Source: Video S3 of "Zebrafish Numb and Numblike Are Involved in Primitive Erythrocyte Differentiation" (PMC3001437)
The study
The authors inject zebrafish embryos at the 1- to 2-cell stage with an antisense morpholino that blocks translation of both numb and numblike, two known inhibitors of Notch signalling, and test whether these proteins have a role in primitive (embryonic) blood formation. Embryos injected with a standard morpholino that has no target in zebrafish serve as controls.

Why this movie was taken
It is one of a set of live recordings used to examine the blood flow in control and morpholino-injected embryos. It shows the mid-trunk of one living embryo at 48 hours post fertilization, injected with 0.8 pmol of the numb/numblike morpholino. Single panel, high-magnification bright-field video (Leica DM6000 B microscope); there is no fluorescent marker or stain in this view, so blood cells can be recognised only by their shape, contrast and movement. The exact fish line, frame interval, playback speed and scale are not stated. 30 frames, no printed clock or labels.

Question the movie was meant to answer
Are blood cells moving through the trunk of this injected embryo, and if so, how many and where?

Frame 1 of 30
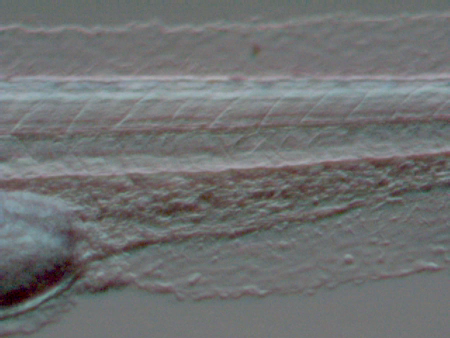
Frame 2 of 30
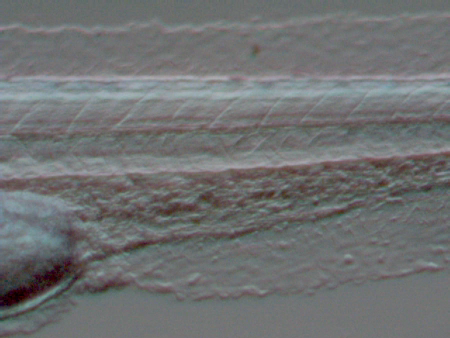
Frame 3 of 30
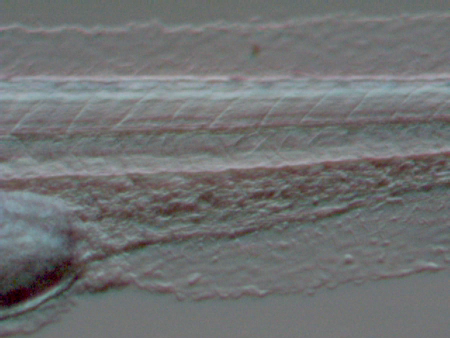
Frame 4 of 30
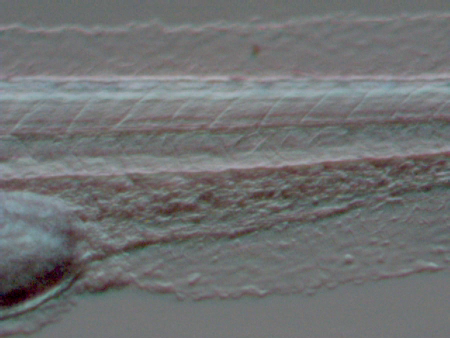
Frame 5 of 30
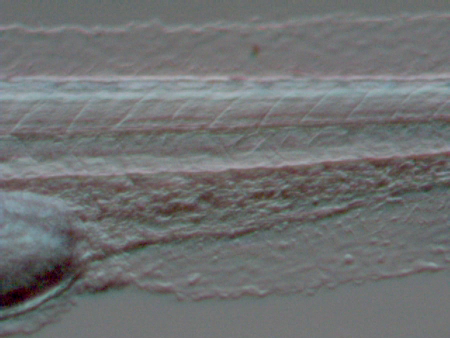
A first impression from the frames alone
A working two-way circulation carries only isolated blood cells, so movement and cell number come apart in this embryo. Seen in frames (tracking in my notes): single cells run tailward in the aorta at about 0.8 of a segment per frame. Others return headward in the venous bed, usually at 0.2 to 0.6 of a segment per frame. Only about five to seven are in view at most times, and the texture around them stays fixed. My earlier comparison found packed streams in the control and no moving cell in another embryo given the same dose, so this is an intermediate case. Established: a stopped heart or closed main vessels would halt both directions. Inference: too few circulating cells explains this better than failed pumping, but cells that never formed, died or are held elsewhere all fit. An early deficit also lowers blood viscosity and wall shear, so any vessel change could be secondary.

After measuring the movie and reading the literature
Blood still flows but carries few cells
In this one zebrafish embryo with reduced Numb and Numblike, blood still moves out along the main artery and back through the vein, but only a handful of cells ride in it, which is how the authors themselves describe the movie.

The tests that would settle the cause cannot be run here: heart output, whole-embryo red-cell count and pooling near the heart are outside the picture, and the frame interval is unknown. What follows concerns one embryo.

At 48 hours a zebrafish embryo should have dense streams of red cells in its trunk. In this embryo isolated cells move in both directions. Automatic linking found 10 tailward tracks in the aorta and 10 headward in the vein; shuffling the frames gave averages of 1.8 and 1.3. Three headward aortic links were no more than chance. Four of four hand-linked aortic cells averaged 33-42 px/frame, and five of six venous tracks 12-26.

The number of cells is low. The detector found 3.4 blobs per frame, or 5.4 with a looser threshold over frames 1-13, against at least 45 in the one control, with about 25 times more changing area there. The reader's 'five to seven' fits only the looser setting. The one other morphant gave none, although the detector recovered cells added to its frames. At low thresholds its vessel band was noisier than muscle, which goes against a clean zero, but linking found no tracks in frames 1-13 and no consistent direction later, where compression freezes the picture. Three movies of single embryos thus look graded; they do not show how embryos are distributed.

Movement shows that something drives flow through open main vessels. It does not show normal pumping. Too few red cells is the best explanation, by group data from other embryos: reduced gata1 (16/25) and globin (10/18) before circulation, dying erythroblasts, less haemoglobin, sparse cells in open vessels, dye filling at 1 pmol, and partial rescue. Against this, Fig S1 shows a same-dose embryo with red cells pooled near the heart and pericardial swelling, the kind of result the reader said would refute the idea. I therefore put reduced cell number as the main cause at about 75%. The viscosity and shear remark is untested. A venous cell that seemed to pause was not confirmed by automatic linking.

Nothing here is new beyond tracking numbers. The movie's own legend says 'few circulating blood cells', the text puts 63/191 morphants in this class, and the authors argue against drastic heart or vessel failure. A partial loss of the same kind is known in a moonshine allele, with 10-100 circulating cells instead of about 3,000, and in csrnp1a morphants.

Conclusion: a correct observation, already reported, with an interpretation that the paper supports for the group but this movie cannot prove for this embryo.

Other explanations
(1) Cells held near heart or yolk. For: Fig S1B,D (1 embryo pictured) and residual stain in Fig 2I, sinus venosus in the text. Against: total haemoglobin and early gata1 are also low. Untested in this embryo. About 15% as main cause. 
(2) Reduced pumping. For: oedema, dye pools at 1 pmol, cardiac defects not excluded. Against: aortic cells still cover 33-42 px/frame, but speed could not be compared with S1 (correlation peak only 0.09). About 10% as main cause. 
(3) Compression hiding cells. S2 is nearly frozen after frame 14; its informative part is frames 1-13, with 0 linked tracks. In S3 cells stay visible at similarly low background change in most frames, though detections fall to 0-1 in frames 19-20, so some faint cells may be missed. Under 5% as explanation of the low count. 
(4) Cells out of focus: aortic cells are faint and blurred, so counts are minimums; does not plausibly explain a 25-fold gap. Under 5%. 
(5) Viscosity or shear altering vessels secondarily: untested; no vessel change was measured.

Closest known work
Nearest: PMC3001437 (source, opened): same movie, same class, same explanation. Left as new: only tracking numbers. 
PMC509301 (moonshine/tif1-gamma, opened at passages): low gata1, erythroid apoptosis; allele m262 has 10-100 circulating cells at 48 hpf against about 3,000. Same kind of partial loss; different gene, stable mutant. 
PMC3541188 (csrnp1a morphants, opened at passages): few circulating cells with heart and vessel development reported normal; different gene, recovers by 48 hpf. 
PMC10415360 (klf1-klf17 mutant, opened at passages): fewer circulating red cells at 2 dpf with large nuclei. 
PMC8971683 (opened at passages): gata1a morpholino used to lower haematocrit and viscosity; covers the viscosity remark.

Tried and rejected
Speed comparison of S1 and S3 by band correlation: failed. Heart rate from aortic step alternation: lag-1 autocorrelation -0.26 to -0.87 in 4 tracks, but co-visible cells not significantly correlated (p 0.22 and 0.47). S1 vein signal alternates every other frame (score -0.89; fin 0.11, myotome -0.16), pulse or encoding unresolved. A paused venous cell: manual links suggest it, automatic links do not confirm it; withdrawn as a finding. S2 low-threshold excess in the vessel band: no consistent direction, and no tracks in frames 1-13. Intersegmental flow seen in S1 but not S3: uninformative with so few cells.

